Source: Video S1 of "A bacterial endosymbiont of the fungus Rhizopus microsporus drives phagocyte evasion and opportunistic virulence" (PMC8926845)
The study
The authors examine how phagocytic cells, both mouse macrophage-like cells and the soil amoeba Dictyostelium discoideum, interact with a clinical isolate of the fungus Rhizopus microsporus (strain FP469-12), and ask whether bacteria living inside the fungus influence this.

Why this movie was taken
It accompanies tests of the fungus on amoebae. D. discoideum (the methods name the axenic strain Ax2) are filmed live in medium conditioned by FP469-12 spores that were not antibiotic-treated. To make it, spores were incubated in HL5 growth medium for 4 h, then removed by centrifugation and 0.45 µm filtration, so the amoebae meet the medium and not the spores. It was added just before the movie starts. Single panel, differential interference contrast (DIC), greyscale, no fluorescent marker. There is no untreated control in the movie. The printed clock runs from 0 to 2340 sec (39 min), about 10 s per frame. No scale bar is visible in the frames provided.

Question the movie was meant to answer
Do the shape, internal appearance and movement of the amoebae change or stay the same after exposure to the conditioned medium, and over what time?

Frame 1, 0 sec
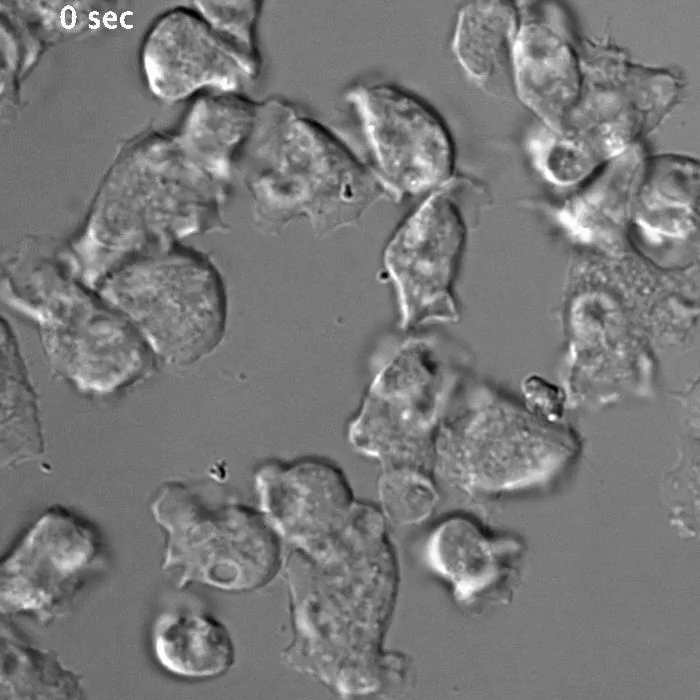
These are Dictyostelium amoebae, wall-less soil phagocytes that, as known from other work, crawl by polymerising actin into pseudopods at the front while myosin II contracts the rear. Axenic strains such as Ax2 also feed on liquid medium by macropinocytosis: actin-rich cups close around fluid and carry it inward as large vacuoles, while a contractile vacuole expels excess water. Shape and internal texture therefore report on the cytoskeleton, membrane traffic and water balance together. The experiment asks whether something soluble released by the Rhizopus spores, or by bacteria living within them, disturbs this machinery without any contact with a spore.

At time zero the cells look alive and cytoskeletally active. Most are flattened and irregular, with broad lobes, ruffled margins and fine spikes that are probably filopodia or retraction fibres, so cortical actin is still shaping the surface and holding adhesions. Their cytoplasm is finely granular, and several contain round, clear-walled compartments, probably macropinosomes or contractile vacuoles, which DIC alone cannot tell apart. Many cells touch in loose groups; a few are rounder and more refractile, perhaps weakly attached or dividing. One frame cannot show movement, and without an untreated control, these first shapes are the baseline for judging later change.

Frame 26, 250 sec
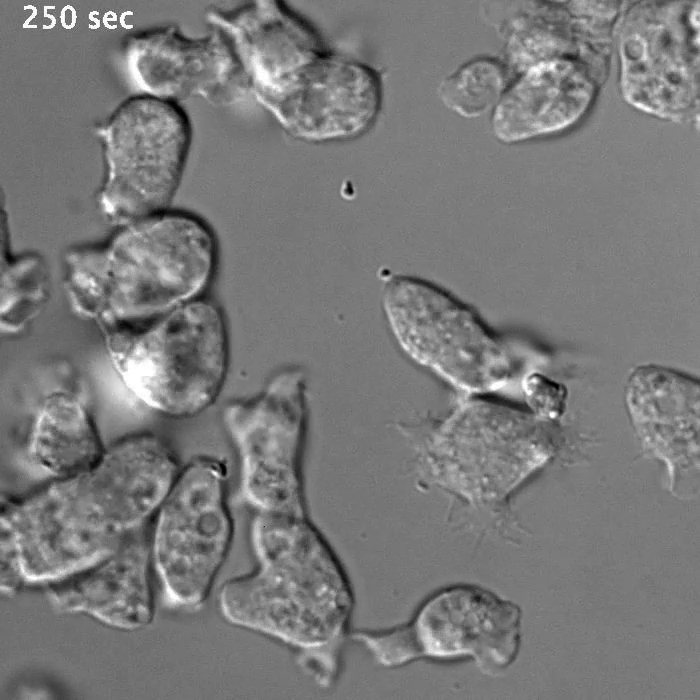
For the first four minutes most amoebae keep crawling, so their motility cycle of actin-driven protrusion, adhesion and myosin-powered rear retraction has not been shut down by the medium. Cells travel a body length or more, slide past and over one another and regroup; one rounder cell noted at the start now bears a broad lobe and a drawn-out extension, so its rounding was transient. Many cells look more compact and elongated than at time zero, but shapes fluctuate too much to call this a response. Clear-walled vacuoles still appear within granular cytoplasm, so no gross swelling is evident.

One amoeba behaves differently. The cell beside the debris particle stays almost in place while its neighbours move, and its margin gradually draws inward, leaving a fringe of fine, radiating threads. These are probably retraction fibres still anchored where the cell had spread. It may be an early responder to the medium, but preparation for division could look similar.

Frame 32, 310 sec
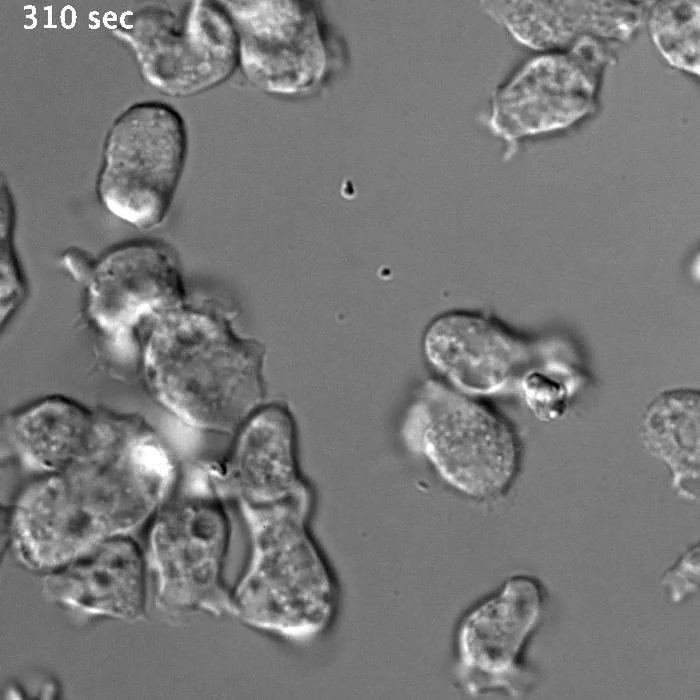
Contraction and loss of adhesion now reshape the amoeba beside the debris. Between about 280 and 300 sec, it draws its ragged margin and radiating threads into a compact oval and extends a pale, smooth-edged lobe on the side away from the debris. The threads were probably retraction fibres that released or were reeled in as cortical myosin pulled the body together. The lobe could be a bleb, where pressure pushes membrane off the cortex, or a pseudopod lifted out of focus. Its finely granular, vacuole-poor cytoplasm still also fits rounding for division. Its neighbour shortens too, and a smooth oval cell in the left-hand chain stays in place and loses most of its small surface projections.

Other amoebae retain active cytoskeletons: one in that chain spreads a thin, ruffled margin, while an isolated cell retracts its long tail and repolarises within a minute. Clear vacuoles persist in several cells, so a uniform response is not yet evident.

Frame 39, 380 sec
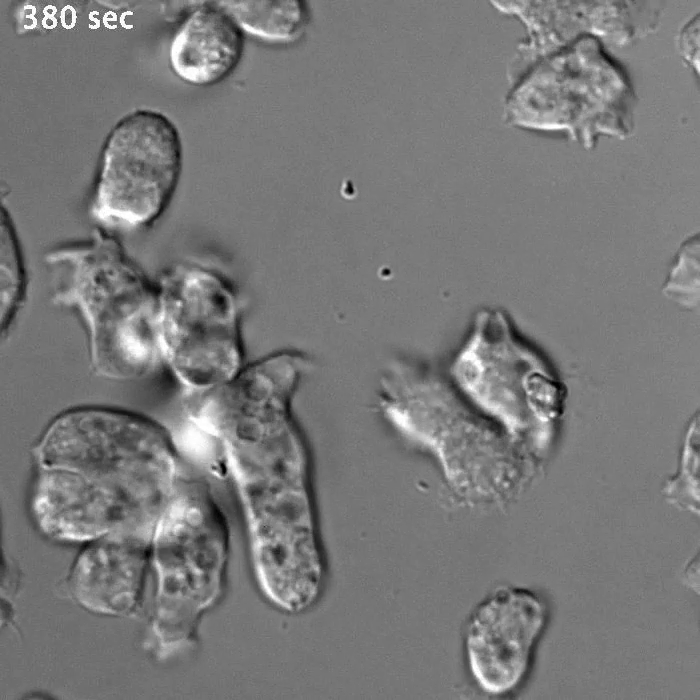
The amoeba beside the debris now lengthens and re-spreads from its two ends. By 360-380 sec its pale lobe has become a spiky, drawn-out projection, while the opposite end flattens into a thread-fringed margin. Actin protrusion and adhesion have therefore returned within about a minute, so the compaction was not a collapse. The spikes suggest actin-driven extension rather than a simple bleb. Spreading at opposite poles after rounding fits a dividing cell as well as a single cell stretching out; no furrow is visible yet. Its neighbour raises a two-pronged crown, perhaps the rim of a macropinocytic cup, while the debris overlaps its outline; DIC cannot show whether it has been engulfed.

Elsewhere, the cells alternate between spreading and compaction. The amoeba near the upper right spreads spiky projections, whereas the isolated lower cell withdraws its ragged end and becomes oval, and one upper cell rounds up. In the central group, two cells lie partly overlapped in tandem and read as one elongated body; the upper one extends a ruffled end and both contain clear vacuoles. The smooth oval cell stays put and shows little surface activity, so it is the best candidate for a sustained change, though division remains possible.

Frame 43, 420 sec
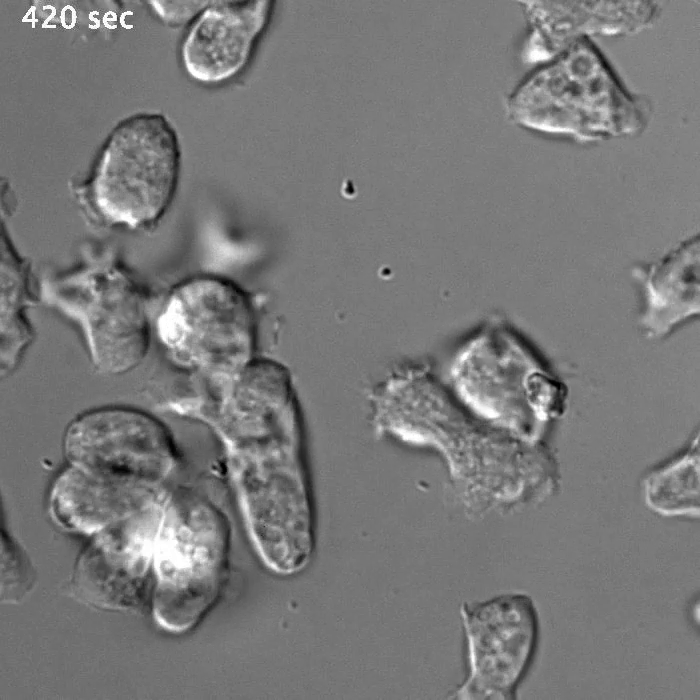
The clustered amoebae now contract, and their actin activity moves to new sites. In the lower-left group, two apposed bodies draw inward from the substrate and round up. The notch between them deepens, more likely as neighbouring cells become distinct than through cytokinesis, though one sequence cannot exclude division. The vacuolated cell below them reels in its ruffled end. In the overlapping tandem pair, the lower cell draws up its rounded end, probably by myosin-driven retraction, while the upper cell's ruffle gives way to a thin side projection. The cell above the pair rounds and thickens.

The granular amoeba beside the debris widens and flattens at both ends by 410-420 sec, and a concave waist appears on its free side. Early cytokinesis would produce this shape, and so would a single cell pulling two ways. The smooth oval cell grows a small ruffled fringe, so it no longer looks persistently inactive. The isolated lower cell spreads again, and the upper-right cell withdraws its spikes but keeps clear vacuoles. The crown beside the debris narrows and sinks, consistent with either cup closure or a collapsed protrusion. Motility therefore persists; a lasting response to the medium is not yet clear.

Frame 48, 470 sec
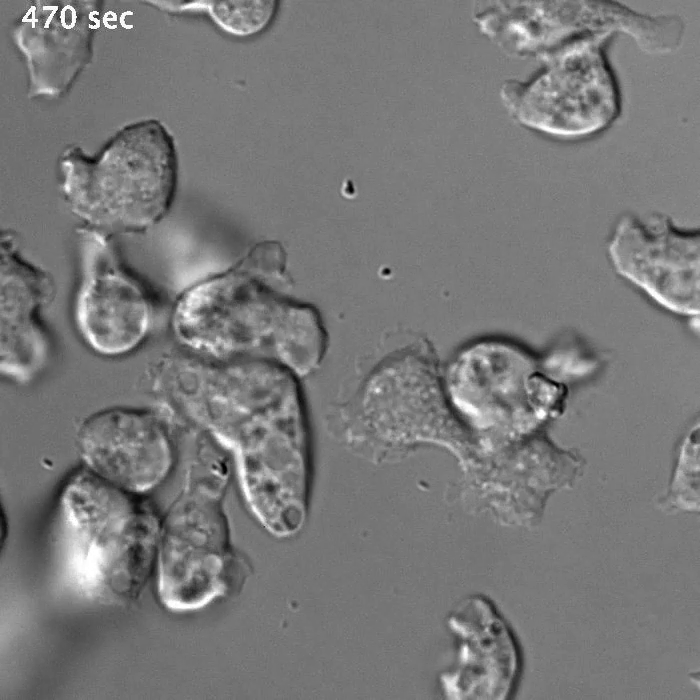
The amoebae are still repolarising and moving apart, so actin assembly and adhesion remain working nearly eight minutes into exposure. The lower-left group separates: one vacuolated cell slides free and pushes a pseudopod back between its neighbours, while another part rises off the substrate, sending a lobe out of focus. In the tandem pair, the upper cell broadens its side projection into a flat front, while the lower cell draws up behind it. A clear vacuole enlarges at the lower cell's rear over about 30 s, probably a filling contractile vacuole. The rounded cell above them spreads again, and the smooth oval cell builds its fringe into a broad lobe or cup, so its earlier quiet was temporary.

The granular amoeba beside the debris spreads thread-fringed margins at opposite ends and narrows further between them. Rounding, lengthening and then a deepening waist now favour cytokinesis, with each half crawling outward, over a single stretched cell, although no nuclei are visible. Its debris-bearing neighbour rounds up. No uniform response to the medium is visible.

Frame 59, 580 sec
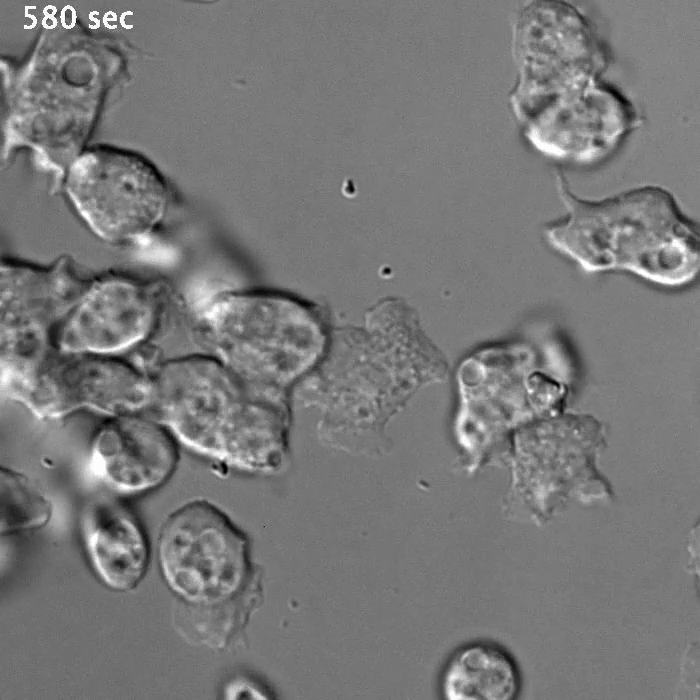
The finely granular amoeba beside the debris has now almost certainly divided: its two spread ends pull in opposite directions, the bridge between them thins to a thread by 510-520 sec, and by 540 sec they are separate, about four minutes after the cell rounded. Ring constriction and traction by the two halves probably both contribute. Both products stay flat, fringed and poor in large vacuoles, as expected of sisters: in other work, dividing Dictyostelium suppress endocytosis in early mitosis and recover it during cytokinesis (PMC7156592). Nuclei are not visible, but the sequence makes the earlier rounding a cell-cycle event rather than a response to the medium.

Elsewhere, the tandem pair separates. A cleft divides the two cells by 530 sec; the upper one sends a thread-tipped front toward the left-hand cells, and the lower one shortens, still holding its rear vacuole. That vacuole lasts about two minutes, close to the 101-118 s average for contractile vacuoles of cells placed in water (PMC7262877). The vacuolated lower cell withdraws its pseudopod, rounds, then spreads a thin sheet on the opposite side. The smooth oval cell loses its lobe, and the isolated lower cell becomes smooth and round from about 520 sec. Large clear vacuoles stand out in several cells, but a rise above baseline is not established.

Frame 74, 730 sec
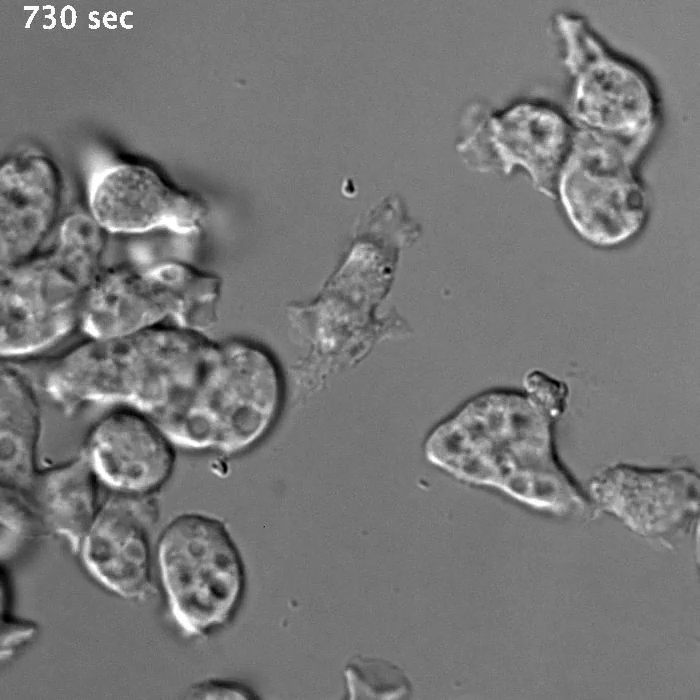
Motility persists past 12 minutes, but several amoebae are becoming compact, smooth-edged and conspicuously vacuolated. The vacuolated lower cell withdraws its thin sheet by about 660 sec and becomes an oval packed with round compartments. The debris-bearing cell changes from ragged to a smooth triangle filled with similar ones. These may be accumulating macropinosomes or contractile vacuoles. Thickening of a contracting cell would also make vacuoles easier to see, so this is a possible early response, not an established one. The debris stays put as this cell shifts beside it, so it was overlapped rather than engulfed.

The two likely sisters keep crawling apart, one elongating behind a ruffled front and the other becoming more compact. Both remain granular and poor in large vacuoles, so the change is not uniform. At upper right, the apposed pair become distinct, a third cell crawls in to join them, and two of the three send out new projections. One round cell in the left-hand group stays in place, and its large clear vacuole disappears by 600 sec, possibly by contractile-vacuole discharge.

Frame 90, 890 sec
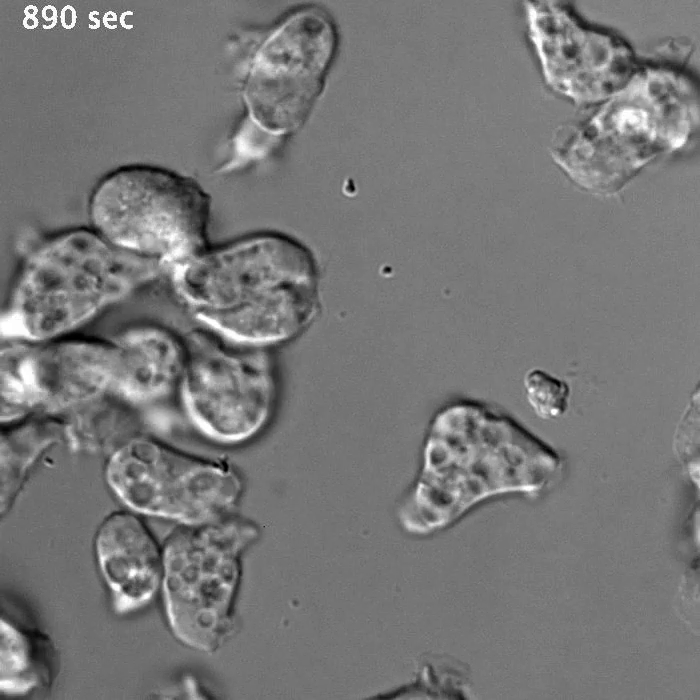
Vacuolation now looks more like a real change in the amoebae than a by-product of contraction. The debris-bearing cell flattens and fringes its margin at 780-810 sec yet stays packed with round compartments, then crawls clear of the debris and becomes smooth-edged again. The lower vacuolated cell likewise spreads and puts out a small pseudopod while keeping many ring-outlined vacuoles, and a left-hand cell is similarly filled. Excess fluid uptake, slowed vacuole processing or osmotic stress could each produce this; without a control, none can be attributed to the medium.

Motility is intact. The granular sister crawls left, meets a ruffled amoeba by about 810 sec, and the two pack into a smooth shared outline with a cleft between them. The round cell with two large vacuoles becomes distinct from its elongated neighbour, so the earlier single outline was probably two apposed cells. Above, the smooth oval cell followed since the first minutes rounds into a dome, still finely granular and vacuole-poor while its neighbours fill. It may be entering mitosis or lifting off the substrate.

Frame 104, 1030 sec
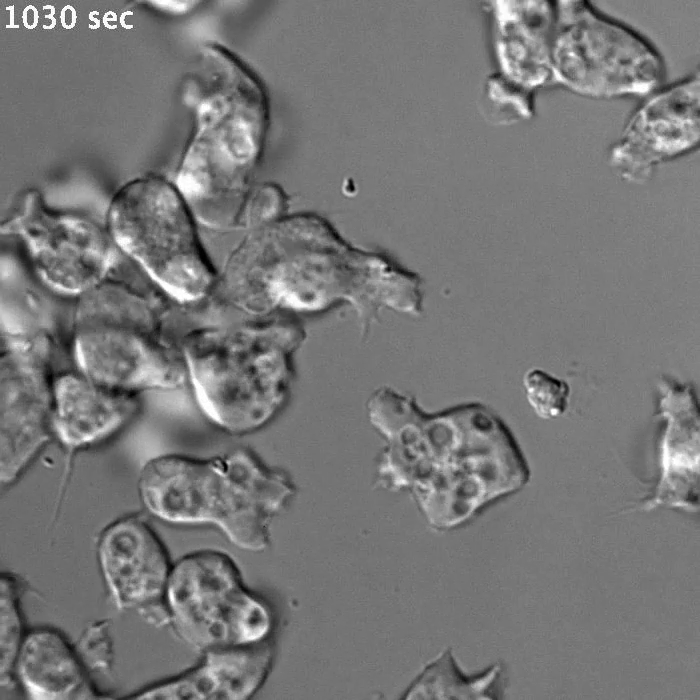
The amoebae are still crawling 17 minutes in while their vacuoles persist, so the internal change, whatever its cause, has not disabled the actin cytoskeleton. The cell that left the debris withdraws its pointed end by about 1010 sec and protrudes from the opposite side, repolarising with its cytoplasm still crowded. Its ring outlines are sharper than at 890 sec, but their size is like that seen when it lay flat at 800 sec, so neither fusion nor swelling is shown in it. The rounded cell below the cleft pair also shows more vacuoles than at 890 sec.

The cleft pair does not stay packed together: from 940 sec one member drives out a ruffled front that reaches and overlaps a small particle by 980 sec, though uptake is not shown. The upper cell crawls down to join the group. The granular dome elongates into a pear shape without a furrow, making mitosis less likely than I suggested, though not excluded. A left-hand vacuolated cell raises a looped projection at 960-980 sec, possibly a macropinocytic cup, suggesting fluid uptake may continue.

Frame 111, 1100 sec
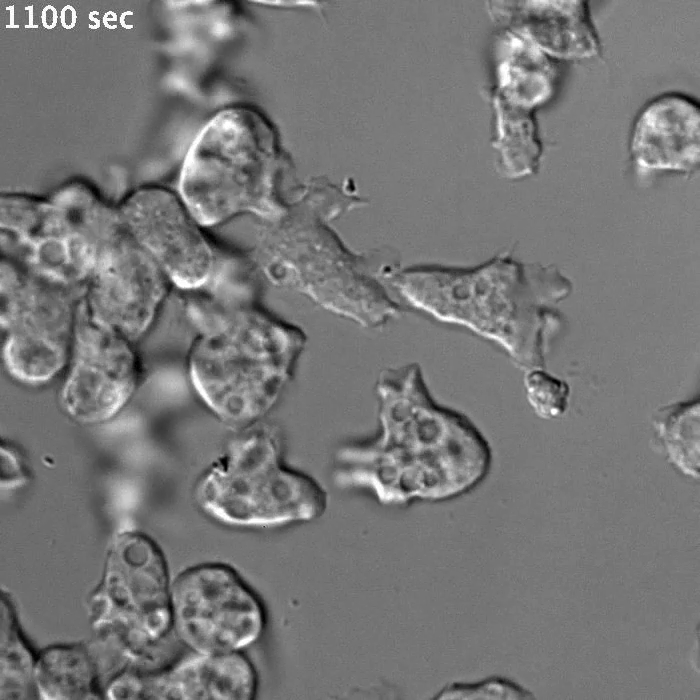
The amoebae still run full protrusion-retraction cycles 18 minutes in, even as vacuoles persist. The cleft pair now pulls into tandem: the leading member stretches, spreads a thin ruffled front and, by 1090-1100 sec, reaches the debris with a side extension. The small particle it overlapped earlier stays where it was, so it was crawled over, not ingested. The flattened trailing member is finely granular with one prominent ring-outlined vacuole and extends its own ruffle, so vacuole load still differs between cells in the same medium.

The cell that left the debris rounds its pointed side while pushing out a crown and, by 1090 sec, paired fingers partly out of focus; its cytoplasm remains crowded. The cell below the cleft pair's old position also stays packed. The particle-bearing lower cell elongates, then shortens and sends a lobe upward, showing several clear compartments, and a left-hand cell displays large rings. This strengthens the vacuolation reading, though thickness and focus affect visibility. The granular pear-shaped cell shortens without a furrow.

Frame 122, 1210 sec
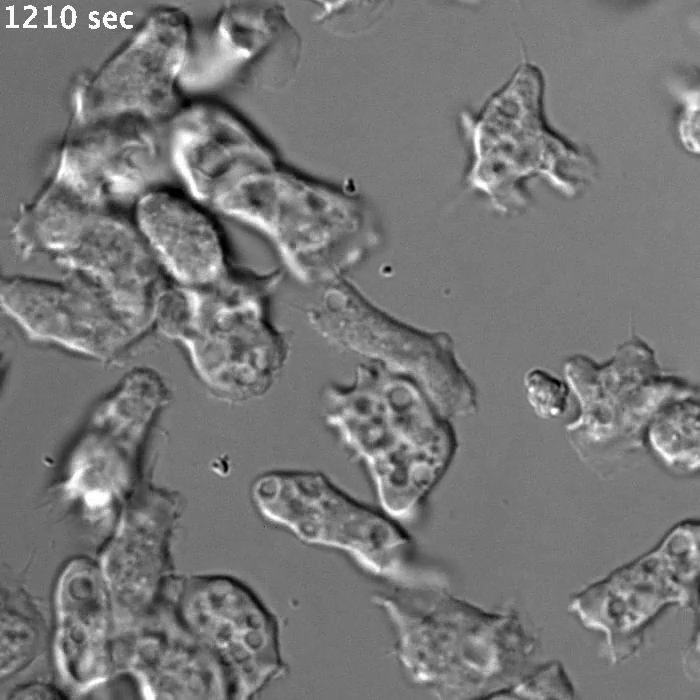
Vacuolation now looks cell-specific rather than a uniform, progressive response, and locomotion remains intact at 20 minutes. The cell that first left the debris withdraws its paired fingers, elongates and roughens one margin while staying packed with ring-outlined compartments. The particle-bearing lower cell sends out a thin front from 1140 sec and crawls off, keeping its compartments; its particle stays behind, so it was overlapped, not carried. The leading member of the former cleft pair likewise passes the debris without engulfing it, and the trailing member stretches alongside the crowded cell.

The left-hand cells spread into thin, finely granular sheets in which the large rings seen at 1100 sec are no longer evident. This weakens the vacuolation reading there: flattening, overlap, focus or vacuole discharge could explain the loss. The upper neighbour also spreads; its large vacuole stays sharply outlined from 1180 to 1200 sec, until a cell edge slides across it at 1210 sec, so its fate cannot be read yet. The oval granular cell between them remains smooth and almost stationary without a furrow; mitosis or weak attachment remain possible.

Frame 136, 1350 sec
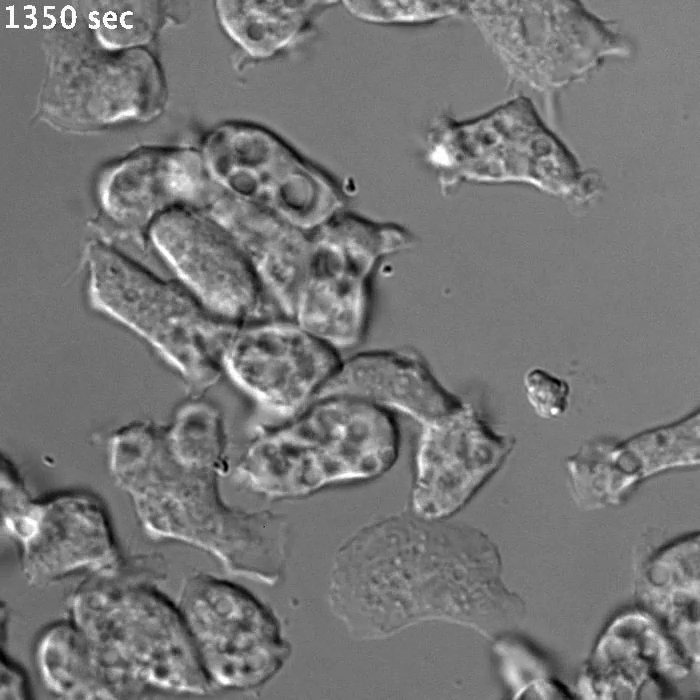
The amoebae keep crawling and reshaping at 22 minutes, and their vacuole load still differs from cell to cell. The crowded cell slides over its granular neighbour, separates by 1330 sec and becomes a smooth oval, still packed with compartments. Below, another amoeba draws in its tail and spreads by 1350 sec into a very thin, granular sheet with only small vacuoles, showing that strong adhesion and actin-driven spreading remain possible.

The large rings in the upper neighbour, briefly hidden by an overlapping edge, are clear again by 1230 sec and persist for two minutes as it moves. In other work, contractile vacuoles of cells placed in water last 101-118 s on average (PMC7262877), so this persistence leans only weakly toward macropinosomes. Its partner pushes out a forked front, then withdraws it to a small horn. The oval granular cell roughens one edge at 1260-1300 sec, then lengthens and smooths without a furrow, so its surface is not inert. A flat left-hand cell raises two rounded, ring-centred lobes, possibly macropinocytic cups.

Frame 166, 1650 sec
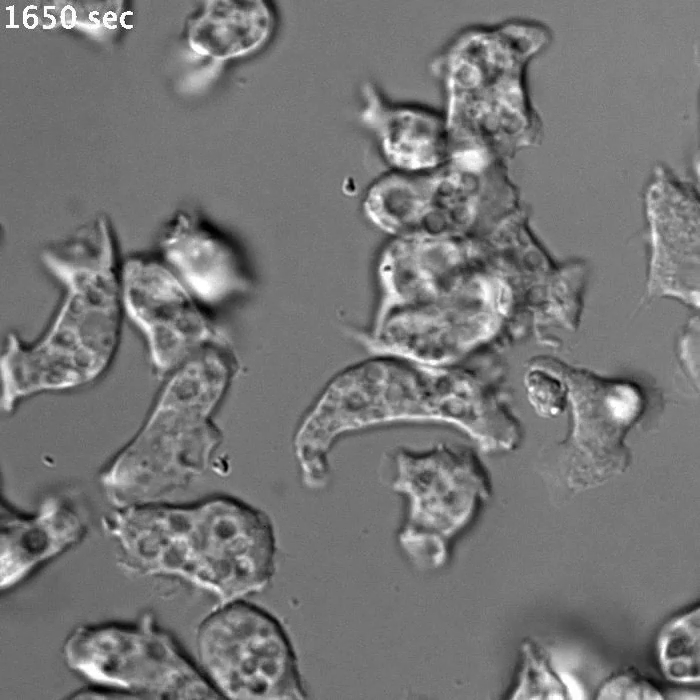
The amoebae remain strongly motile past 27 minutes, and ring-outlined compartments now show in most of them. The central group splits: one file crawls toward the debris side while the left-hand cells move the other way. By 1600 sec only fine threads, probably retraction fibres, trail into the widening gap.

The very thin sheet-like cell contracts by 1400 sec and shows many compartments by 1450-1500 sec. Thickening may have revealed existing vacuoles, or fluid uptake may have added some. The crowded cell flattens and crawls off still packed, and the cell above it stretches into a vacuolated crescent, so a high load does not stop polarisation. The large rings of the upper neighbour are still there at 1510 sec, well over four minutes after they reappeared, which favours macropinosomes over a contractile-vacuole cycle.

The oval granular cell lifts at one end from about 1440 sec while its neighbours overlap it, and is a round, unfocused body by 1490 sec. It becomes angular by 1650 sec without visible division. Lost adhesion fits best; mitosis is not excluded. A granular, vacuole-poor amoeba crawls over the debris, then curls a margin around it, but engulfment is not shown.

